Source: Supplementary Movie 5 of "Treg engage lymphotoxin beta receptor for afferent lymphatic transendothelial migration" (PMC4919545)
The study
The authors ask how regulatory T cells (Treg) of mice leave tissue and enter lymphatic vessels on the way to lymph nodes, and which surface molecules on the T cells and on the lymphatic endothelium matter.

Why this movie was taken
It is the control for a movie in which an antibody blocking the adhesion molecule VCAM-1 was used. A C57BL/6 mouse ear was injected with Alexa 488 anti-LYVE-1 to mark lymphatic vessels and, 6 h later, with wild-type CD25+ natural Treg labelled with eFluor 670, together with 5 µg of Rat IgG2a isotype control antibody. Four hours later the ear was removed and imaged live at 37 °C by confocal microscopy (20x water objective; z-stacks 18-24 µm high, once a minute for 30 min). One panel, 30 frames, no clock printed. Green should be LYVE-1 and cyan the Treg; this is inferred from the dyes, as no colour key is given. Scale bar 32 µm.

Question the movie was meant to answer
How do Treg move in ear tissue in the vicinity of lymphatic vessels under control antibody treatment?

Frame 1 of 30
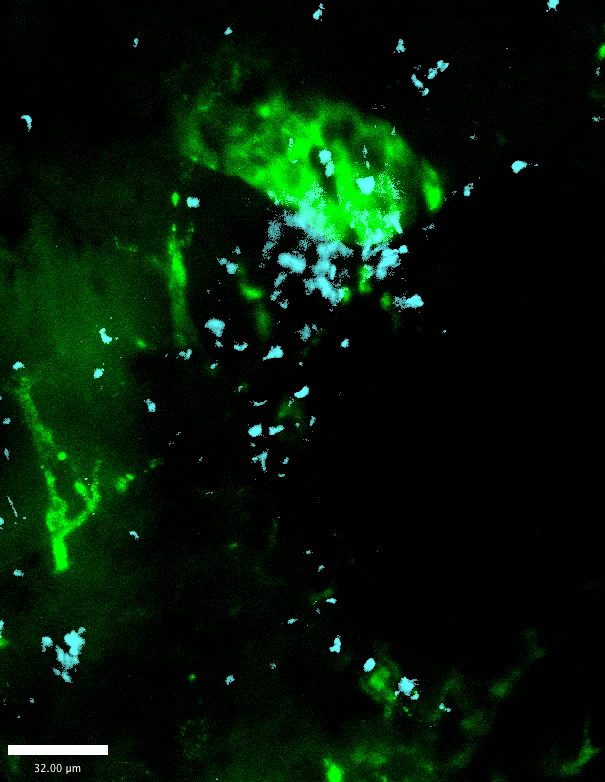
Regulatory T cells injected into this mouse ear four hours earlier now lie gathered around a lymphatic vessel, the route by which T cells leave skin for the draining lymph node. In other work, initial lymphatics are thin endothelial tubes with discontinuous, flap-like junctions (PMC8161367). Their endothelium presents cues such as CCL21, and T cells crawl through the matrix toward the wall, adhere, and squeeze across into the lumen. VCAM-1 on the endothelium can bind the integrin α4β1 (VLA-4) on T cells. Resting lymphatic endothelium carries little VCAM-1 (PMC8161367), but Treg can raise it, together with CCL21, on cultured lymphatic endothelium through their surface lymphotoxin (PMC8065509). The isotype antibody should leave any such contact intact, so this movie sets the baseline against which blockade is judged.

Anti-LYVE-1 outlines a broad vessel segment nearly 90 µm long, with patchy staining, plus thinner branched strands elsewhere; the short isolated pieces could be out-of-plane vessel or LYVE-1-positive macrophages. Treg crowd densely along one side of the broad segment, and several overlap it, while others lie scattered through the interstitium, singly or in small groups. Some are compact and others elongated or irregular, as crawling cells often are, though one frame cannot show motion. The crowding may reflect attraction and adhesion, or simply where the injection deposited the cells. Overlap in this thin stack does not establish whether Treg are on, under or inside the vessel.

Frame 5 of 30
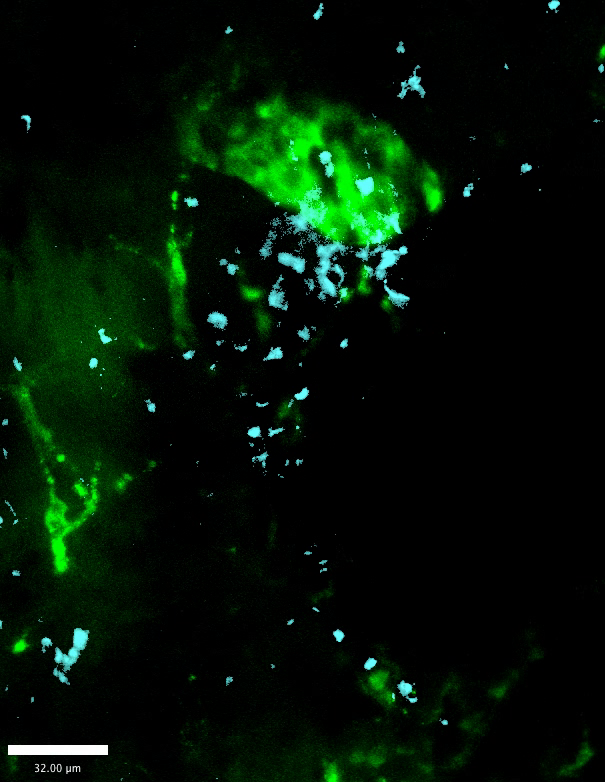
The Treg near the vessel are probing and reshaping more than travelling: over about four minutes most keep their places, while a few crawl a few micrometres. The clearest mover, beside a small LYVE-1 patch at the outer edge of the crowd, is compact as it shifts away, then turns back and stretches a narrow process toward the crowded vessel side. That is probably actin-driven polarisation, though overlapping neighbours make its identity uncertain. Within the crowd, one cell's patchy signal gathers into a fuller body. Away from the vessel, separate Treg pieces draw together into a branched shape, either one cell's protrusions or several cells meeting.

The compact Treg overlying the vessel stay almost fixed, which could reflect firm adhesion, confinement or poor viability; none visibly crosses the wall. The hazy Treg signal over the crowded margin does change, losing nearly a third of its area. LYVE-1 dims too, so bleaching or a depth shift explains this at least as well as Treg departing. A detached LYVE-1-positive body also moves about 5 µm in from the edge of the field while nearby strands stay put, favouring a motile macrophage there.

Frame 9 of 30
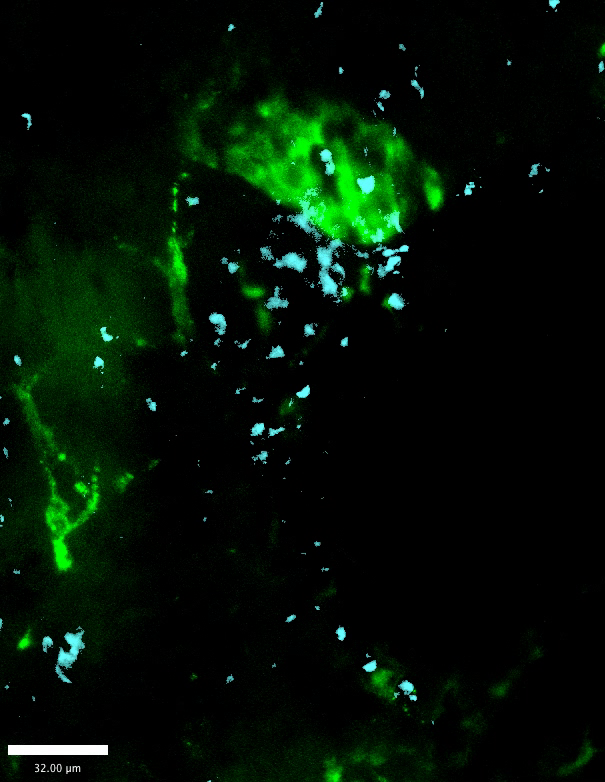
The Treg keep exploring locally, advancing and reversing instead of heading steadily into the vessel. At the crowd's outer edge, the Treg signal that had stretched from a small LYVE-1-positive patch first draws back into neighbouring cells, then extends outward again; by the end a compact body lies against the patch, a swing of roughly 8 µm each way within four minutes. If this is one cell, it probably repolarised its actin cortex and reversed, but contact with neighbours leaves an exchange of cells possible.

Beyond the vessel's far side, the branched Treg shape separates into bodies about 10 µm apart, one nearer the vessel, which favours several cells meeting briefly, although a thin link could be undetected.

The Treg overlying the vessel still hold position, including one within a LYVE-1-poor slit. That slit could be a gap or merely weakly stained wall, and no crossing is visible. Normal adhesion to VCAM-1 might retain them, but this control alone cannot show that.

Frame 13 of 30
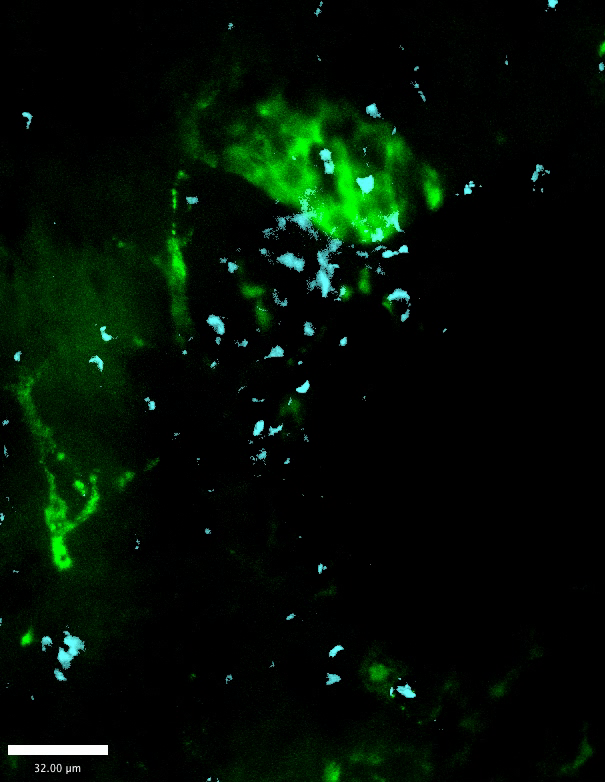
Individual Treg are now crawling in short bursts, but not all toward the vessel. At the crowd's outer edge, the compact cell leaves the small LYVE-1-positive patch, while a second Treg sets out from about 8 µm outside the vessel edge and covers about 9 µm in two minutes, away from the wall. It then bends over the patch, meeting or overlapping the first. This supports my earlier alternative: at least part of the back-and-forth there is an exchange of cells, not one cell reversing.

Deeper in the tissue, another Treg quits the LYVE-1-positive patch it had rested against since the start, travels roughly 12 µm in three minutes, then pauses. A rest of at least eight minutes followed by a run at about 4 µm per minute suggests lasting but reversible attachment, with a fresh round of actin polarisation at release.

On the vessel's far side, one Treg gathers into a compact body, moves up to the edge and stops there, perhaps adhering. No crossing is visible. The cells overlying the vessel remain fixed beside these fast movers, so their stillness is local: firm adhesion, confinement or poor viability all remain possible.

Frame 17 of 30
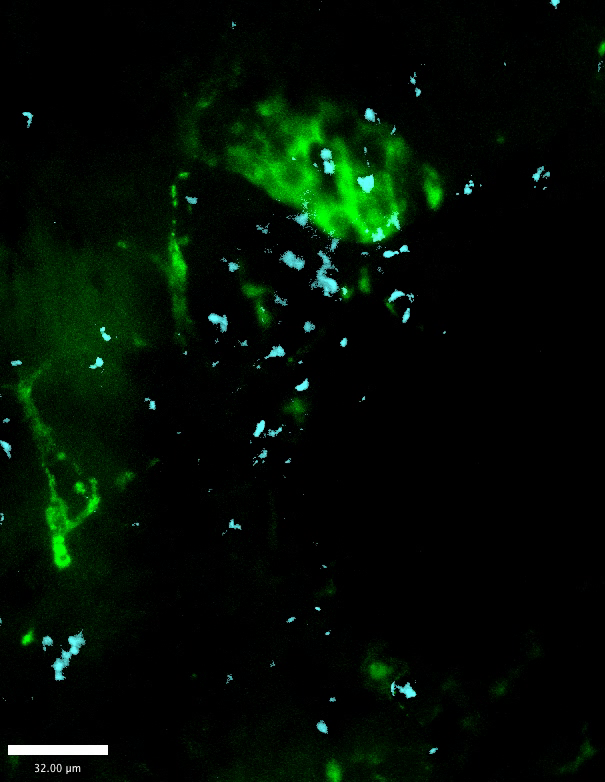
Two Treg deeper in the tissue now make the longest runs, while those at the vessel stay engaged locally. The cell that had left the deep LYVE-1-positive patch ends its pause and crawls about 16 µm in four minutes, roughly 4 µm per minute, away from the crowded vessel and in the general direction of other LYVE-1-positive tissue that it has not reached. That matches the 4–5 µm per minute reported for T cells in resting skin (PMC8161367), so this cell is healthy and fully motile. A second Treg follows much the same path about 10 µm behind and at similar speed, while its signal shrinks to a fragment, so it is probably leaving the imaged depth. Shared matrix tracks could steer both, though a common chemokine cue is possible.

Within the crowd, diffuse Treg signal near the vessel edge first condenses into a separate body, shifts about 5 µm outward, then fades, suggesting detachment or movement in depth. At the outer LYVE-1-positive patch, the curved Treg shape opens into two bodies, supporting two cells in contact.

The compact Treg on the vessel's far side remains at the edge, consistent with adhesion. Those overlying the vessel stay fixed, with no visible crossing.

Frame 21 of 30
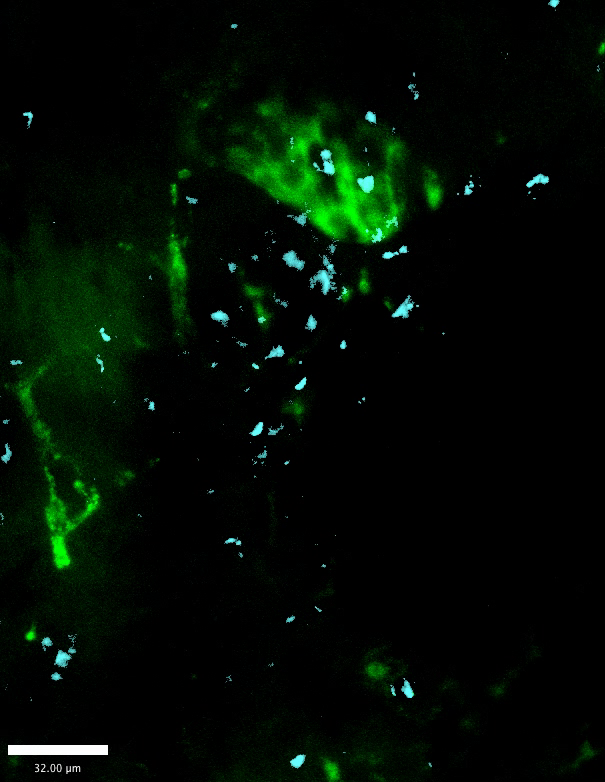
The motile Treg explore both the matrix and the LYVE-1-positive structures they meet, without settling. The deep runner keeps going, covering roughly 15 µm in four minutes. It comes within about 2 µm of a LYVE-1-positive body, where it slows to about 2 µm per minute, stretches and turns along one side. It then speeds up again and moves off. Brief contact followed by release is possible, as is steering by the matrix or a physical obstacle; there was no lasting capture. Another interstitial Treg moves about 5 µm away from the vessel, then pauses.

At the crowd's outer edge, the two Treg bodies around the small LYVE-1-positive patch join into a hook, gather into one body about 10 µm long, then swing off much of the patch. This weakens my two-cell reading: one cell bent around the patch, joined by out-of-plane cytoplasm, could do the same.

The Treg over the vessel, and the one at its far edge, hardly move. The Treg in the LYVE-1-poor slit is not inert, however: a thin side process 2–3 µm long becomes connected to its body, probably a protrusion, though a neighbour rising into view could look alike. Stable adhesion remains possible, but no entry is visible.

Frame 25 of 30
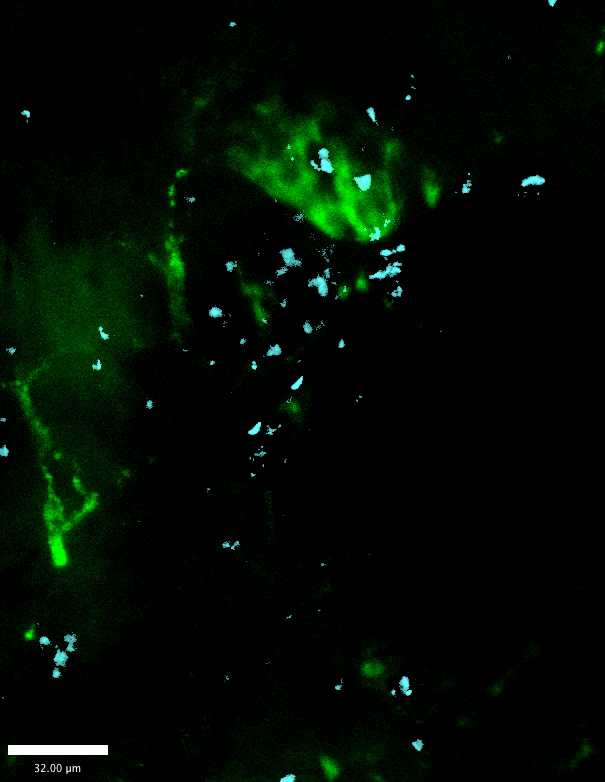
One of the most active Treg now moves toward the lymphatic, though it does not reach the wall. At the crowd's outer edge, the Treg signal bent around the small LYVE-1-positive patch first pivots and stretches, then gathers into a compact body about 10 µm closer to the vessel. It next spreads into an irregular, patchy shape just outside the edge, beside a stationary Treg. A smaller piece trails near the patch, so two cells in contact or one cell with a lagging rear both remain possible. Renewed protrusion and contraction probably drive the move, but earlier reversals warn against calling it chemotaxis.

The Treg at the vessel's far edge narrows and elongates without leaving, so it is probably alive and held there. Those over the vessel remain in place with no visible crossing, but the one in the LYVE-1-poor slit keeps its side process and lengthens it slightly, which makes a dead cell less likely.

The deep runner crawls out across the edge of the field within a minute; three minutes later a Treg lies at the same spot, perhaps the same cell turning back. About 40 µm away another Treg condenses from small fragments, probably rising into view.

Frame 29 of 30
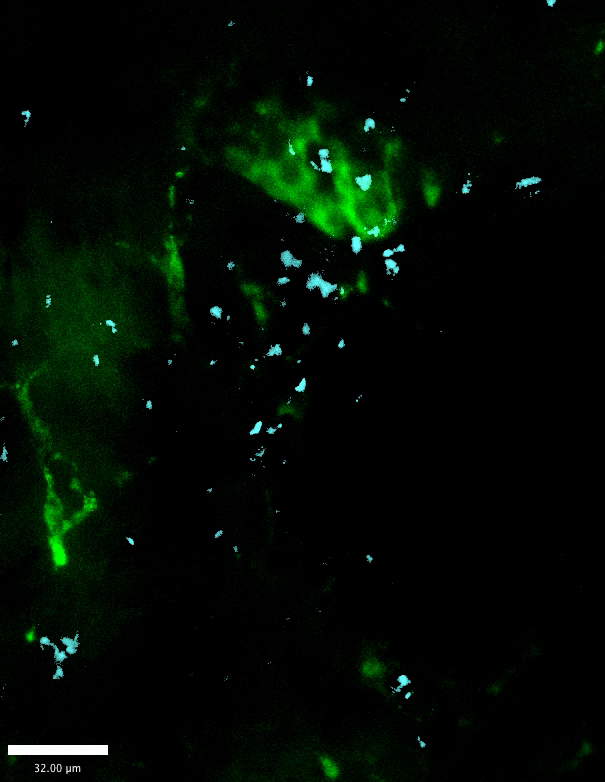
One Treg now reaches the lymphatic wall. Just outside the vessel's crowded end, the patchy signal left by the earlier mover gathers into a compact body and crawls about 10 µm to the edge in two minutes. There it flattens along the LYVE-1-positive margin, partly overlapping it and merging in projection with the stationary Treg signal. Within another minute it is compact again, about 5 µm along and at the outer edge. Brief spreading suggests adhesion, perhaps through integrin α4β1 binding VCAM-1, followed by partial release or a search for an entry site. My earlier caution about direction is softened but not removed, since one approach does not prove chemotaxis.

The rest of the mover's signal stays behind, about 9 and then 13 µm from it, and rounds into its own body. That favours two cells that had been in contact around the small LYVE-1 patch; only one went to the wall.

Nearby, a small Treg body condenses and joins a larger neighbour, through contact or as one cell's reconnected process. The far-edge Treg rounds up and shifts a few micrometres nearer the vessel, so it is not firmly fixed.

Treg over the vessel still hold place. A small sliver of Treg signal over the LYVE-1 area brightens, probably rising into view; it does not show entry.

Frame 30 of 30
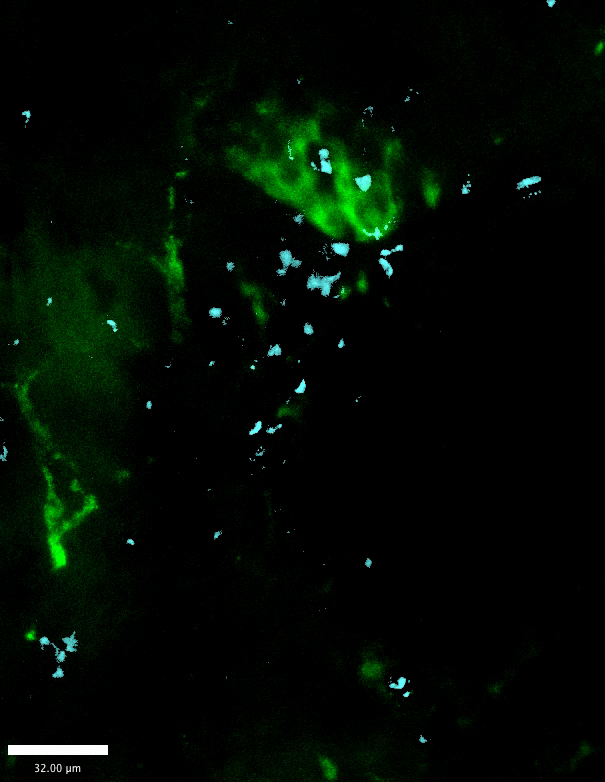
The Treg at the lymphatic wall seems to be searching along it, not entering. The compact cell that touched the crowded margin a minute ago slides about 5 µm beside it and broadens, with small fragments ahead that may be thin leading protrusions. A narrow gap now separates it from the LYVE-1 edge, favouring brief, reversible contact. Its stationary neighbour thins into an arc along the margin, probably flattening on the endothelium, though its depth is unknown.

Just outside, the largest Treg body extends a process, a small body joins a larger one, and a rounded cell elongates, so actin-driven reshaping continues. The far-edge Treg dwindles to faint pieces a few micrometres farther from the vessel, probably leaving the imaged depth; its last approach was not a step toward entry.

Treg over the vessel remain fixed. This control therefore shows varied, mostly local motility with transient wall contact and no visible crossing in 30 minutes; VCAM-1's role needs the blocked comparison.

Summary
In other work, T cells leave skin by crawling through matrix to initial lymphatics, adhering to the endothelium and squeezing through its junctions; VCAM-1 on the wall can bind α4β1 on the T cell. Here the Treg show the crawling and brief wall contact, but no visible crossing. At 0 min they crowd along one side of a broad LYVE-1-positive vessel. Through about 12 min most reshape in place, while a few crawl in short, reversing bursts around a small LYVE-1 patch. A deeper Treg rests against LYVE-1-positive tissue for at least 8 min, leaves, and from about 12 to 20 min runs at roughly 4 µm per minute with a second Treg behind it for the first four minutes. It slows and turns within about 2 µm of another LYVE-1-positive body, then leaves the field. Between 20 and 28 min Treg signal from the crowd's outer edge moves closer to the vessel and separates into two bodies; one reaches the wall, flattens, then slides along it by 29 min. Treg overlying the vessel barely move, though one grows a thin process. Displayed Treg area falls by two thirds across the whole field and LYVE-1 by about half, so bleaching or a depth shift probably explains much of the crowd's thinning.

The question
Under control antibody, Treg near the lymphatic behave in mixed ways: many stay in place while changing shape, and a minority crawl in bursts with frequent turning. Of about 40 bodies that could be followed for seven minutes or more, roughly a fifth shifted more than 5 µm. The movie answers the question partly. Frames 9–17 show local back-and-forth and interstitial crawling, frames 17–21 the end of the long run and its turn, and frames 25–30 an approach followed by brief wall contact. Consistent homing and entry are not shown: few cells approach, identities blur in the crowd, and the projected thin stack hides depth. In the anti-VCAM-1 movie, measured the same way, about 7% of 83 bodies shifted that far. That is only a hint, because it is one far more crowded ear; VCAM-1's contribution needs tracking across several ears.

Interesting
First, fixed and motile Treg lie within tens of micrometres of each other. The fixed cells over the vessel may be adherent, trapped in the lumen or wall, or dying; the process that one of them in a LYVE-1-poor slit grows from about 16 min argues against death for that cell. The contrast is clear, its cause uncertain. A viability dye, CD31 staining and orthogonal views would separate these.

Second, a LYVE-1-positive body enters at the edge of the field, moves about 7 µm toward a Treg cluster in six minutes, then creeps on and stays within a few micrometres of it. It is probably a macrophage, perhaps interacting with Treg; I am confident of its motion, but not of contact. F4/80 or CD206 staining with high-resolution imaging, then macrophage depletion, would test this.

Third, diffuse Treg signal along the vessel margin loses about four fifths of its area by frame 17, while several compact cells persist. Isolated Treg far from the vessel also shrink and LYVE-1 dims, so fading below the display level is the simplest reading; thin cells departing, even into the lumen, cannot be excluded. Deeper stacks, a stable reference dye and a second Treg label would distinguish loss from movement.

